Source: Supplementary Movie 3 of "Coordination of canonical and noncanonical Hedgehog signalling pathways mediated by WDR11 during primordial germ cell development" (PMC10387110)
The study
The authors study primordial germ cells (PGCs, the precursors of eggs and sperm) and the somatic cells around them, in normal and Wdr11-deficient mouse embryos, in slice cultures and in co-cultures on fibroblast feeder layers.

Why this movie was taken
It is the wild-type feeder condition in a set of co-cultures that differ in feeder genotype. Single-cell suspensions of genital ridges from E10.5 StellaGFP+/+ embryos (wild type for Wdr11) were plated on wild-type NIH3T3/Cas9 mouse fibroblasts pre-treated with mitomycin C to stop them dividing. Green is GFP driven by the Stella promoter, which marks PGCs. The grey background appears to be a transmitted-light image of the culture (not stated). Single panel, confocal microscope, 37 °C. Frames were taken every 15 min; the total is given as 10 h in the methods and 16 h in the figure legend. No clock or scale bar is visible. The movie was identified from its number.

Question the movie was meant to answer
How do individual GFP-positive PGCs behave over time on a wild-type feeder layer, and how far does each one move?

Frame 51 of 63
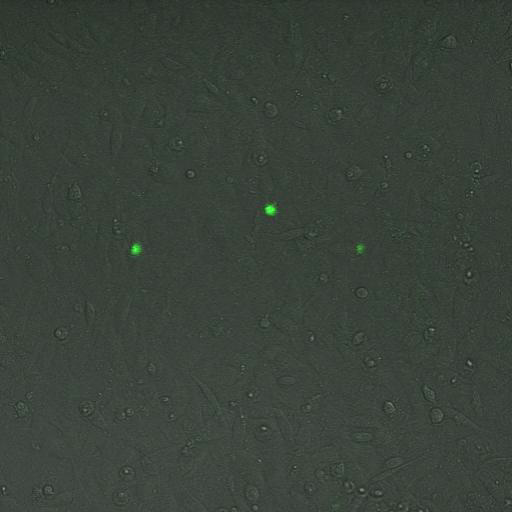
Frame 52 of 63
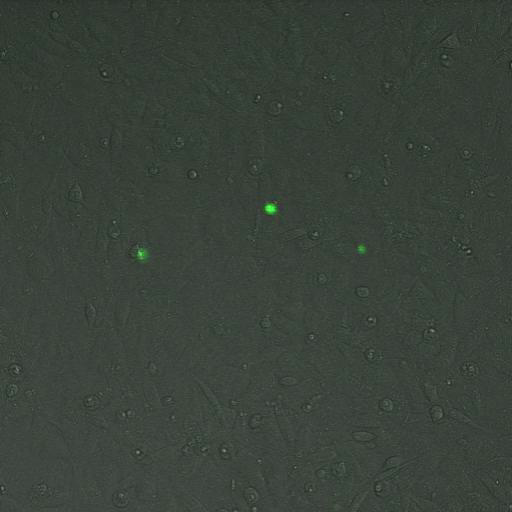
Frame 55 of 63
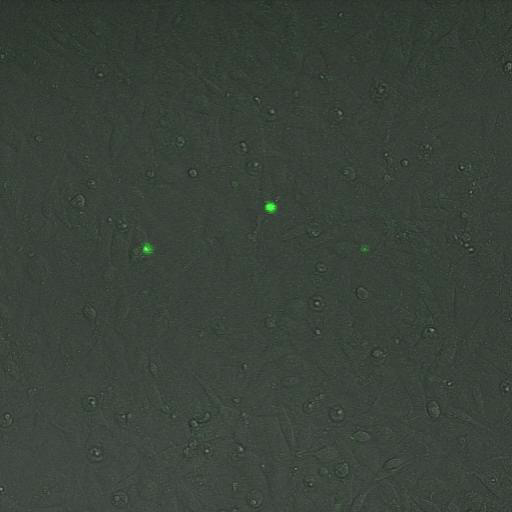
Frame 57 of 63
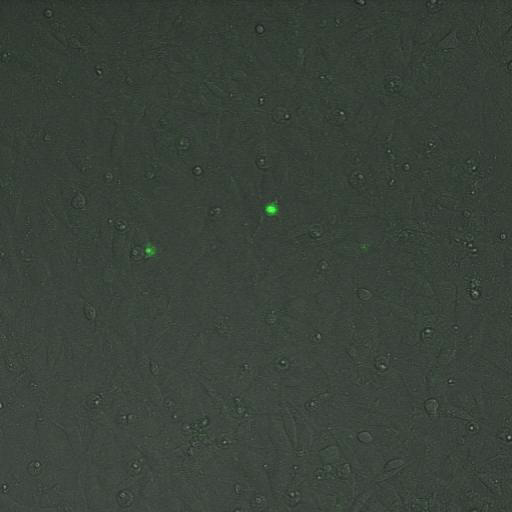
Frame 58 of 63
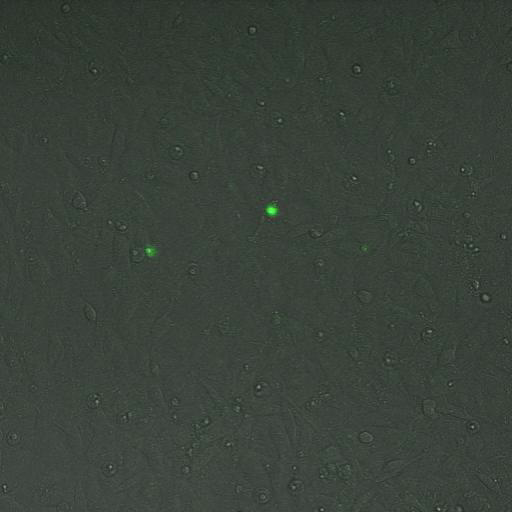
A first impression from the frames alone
The GFP-negative neighbour appears almost exactly where the left PGC had just been, so it may have been uncovered or left behind rather than arriving from outside. Seen: in frame 51 the left PGC has no clear GFP-negative neighbour. In frame 52 the PGC has stepped aside, and a grainy round body of about PGC size overlaps its trailing side, centred near the PGC's previous position. No approach is visible in the frames before, although 15 min sampling could miss one. From frame 52 on, the PGC's GFP patch is dimmer and usually more compact than before. The body stays within about one diameter to the end and shifts with the PGC in the last hour. The notes favoured a push by a loose cell that slid in. Inference: the body could instead have lain beneath the PGC, hidden by the GFP overlay, with the PGC climbing or sliding off it. A stranger option is a shed, GFP-poor part of the PGC or a cell-in-cell separation. Shedding of lobes by PGCs is known in C. elegans, but I know of no basis to assume it here, and soluble GFP would be expected in a shed lobe. An unlabelled ridge somatic cell in heterotypic contact is the most ordinary reading.

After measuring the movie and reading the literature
Unlabelled round cell appears beside a germ cell
In one event, a round unlabelled body appears within 15 minutes where a cultured mouse germ cell had just been; it is probably an ordinary neighbouring cell and not a part shed by the germ cell, but the film cannot tell whether it arrived, rounded up in place or had been hidden underneath.

The event is real, and it is one event in one of three germ cells. In frame 52 the left germ cell makes its largest step, 8.2 px against a median of 2.2 px. A round unlabelled body is then visible about 4 px from where the germ cell had been centred and persists to the end. The germ cell's GFP falls by about a third in that frame and its patch widens, while the other two do not change. I infer a small change in height or focus; loss of material is not excluded by dimming alone.

What cannot be tested here comes first: light directly under the germ cell is hidden by the overlay and compression, frames are 15 min apart, and nothing marks nuclei or membranes. Whether the body arrived, rounded up in place or was uncovered is therefore open.

The first reader's argument that no approach was seen is weak. Away from germ cells, 29 textured bodies appear abruptly with nothing within 12 px beforehand, nine with nothing within 25 px, although these automatic detections may include debris. A similar body develops about 30 px away with no germ cell on it. Unlabelled bodies lay beside germ cells in all five other co-cultures opened, and one in Video 4 appeared and then touched a germ cell. The ridge suspension was unsorted, so unlabelled cells are expected.

Other measurements go against simple arrival. A random landing that close is unlikely, about 0.005-0.016 from the detected rates; a push or an origin in place is needed. The body is small in frame 52, so the germ cell could almost have covered it. Its late appearance matches the site weakly but above chance in 7 of 9 frames 43-51. That match is not specific: it also exceeds chance in 4 of 11 frames 28-38, when averaged images show no ring, and is nearly as strong round the middle germ cell. Injected full-size bodies score clearly higher, but the test misses the visible body in frame 52. So it argues against a hidden full-size body and not against a small one.

Shedding is unlikely: the body carries at most about 3% of the germ cell's green signal, unlike C. elegans lobes, which contain germ-cell contents.

I put an ordinary neighbour that arrived (0.40) or rounded up in place (0.30) ahead of an uncovered one (0.25). The source passages, Fig. 8 and the supplement as far as read do not describe it. The closest assay opened is PMC3188585. Passive displacement by neighbours may add to measured germ-cell distance, but that is untested. Interest is low.

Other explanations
1. Small or flat cell already under the PGC and uncovered (0.25). FOR: about 4 px coincidence; the body in f52 is fitted with r 5 px, small enough to be almost covered by a GFP patch of r about 8; template match exceeds the shuffled 95th percentile in 7 of 9 frames f43-51 (r 0.36-0.54), against 0 of 4 in f1-7. AGAINST: injected full-size bodies give r 0.60-0.76, amplitude 0.85-1.48; real f43-51 amplitudes are 0.26-0.49. The match is not specific: 4 of 11 frames f28-38 also exceed the null although the averaged images of f24-35 show no ring, and the middle PGC, without a body, gives mean 0.35 against 0.41 (f39-51). TEST FAILURE: the template misses the body that is visible in f52 (r 0.33, null 0.38), so this test cannot exclude a body with the f52 look.
2. GFP-poor part shed by the PGC (0.03). FOR: persistent dimming from the same frame. AGAINST: body GFP at most about 3% of the PGC excess; later diameter at least that of the GFP patch; similar bodies form away from PGCs.
3. Release of an engulfed cell (0.01): no vacuole seen, but saturation would hide it.
4. Codec or overlay artefact (0.01): template r 0.71-0.88 in independent frames f60-63, all 11 frames f53-63 above null (f57-60 built the template, a check code f57-60, so f61-63, r 0.71-0.75, are the strictly independent ones).

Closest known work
PMC3188585 (opened, passages) is the nearest: mouse PGCs filmed on mitomycin-C feeders, with Steel factor from surrounding somatic cells controlling motility. Same assay type; it used flow-sorted PGCs, and the passages read describe no uncovered or pushing neighbour. Left as new: one unresolved contact event, no mechanism.
PMC10387110 (opened, passages): the source; event not described.
PMC9536838 (opened, passages): C. elegans PGC lobes are germ-cell contents cannibalised by endoderm; here the body lacks GFP.
PMC13226715 (opened, passages): transient blebs of mouse germ cells at the mitosis-to-meiosis transition; later stage, blebs retract.
PMC7181751: search result only, not opened.

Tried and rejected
Site texture over time: too few unmasked pixels in most frames. First crops missed the cell. First drift run crashed (though it found no duplicate frames in f40-63). First template run returned nothing. Template with injection: valid for a body of late size and focus, fails on f52. Same-offset control on the middle PGC: the pre-f52 match is not specific; its search window was not aimed at the body after f52, so its late values are not a positive control. The Video 6 rows of a check used a fixed crop that the PGC left, and are not used. In a check the second Video 4 PGC was lost by the tracker. Literature searches for shedding or cell-in-cell release in mouse PGCs gave no close match.

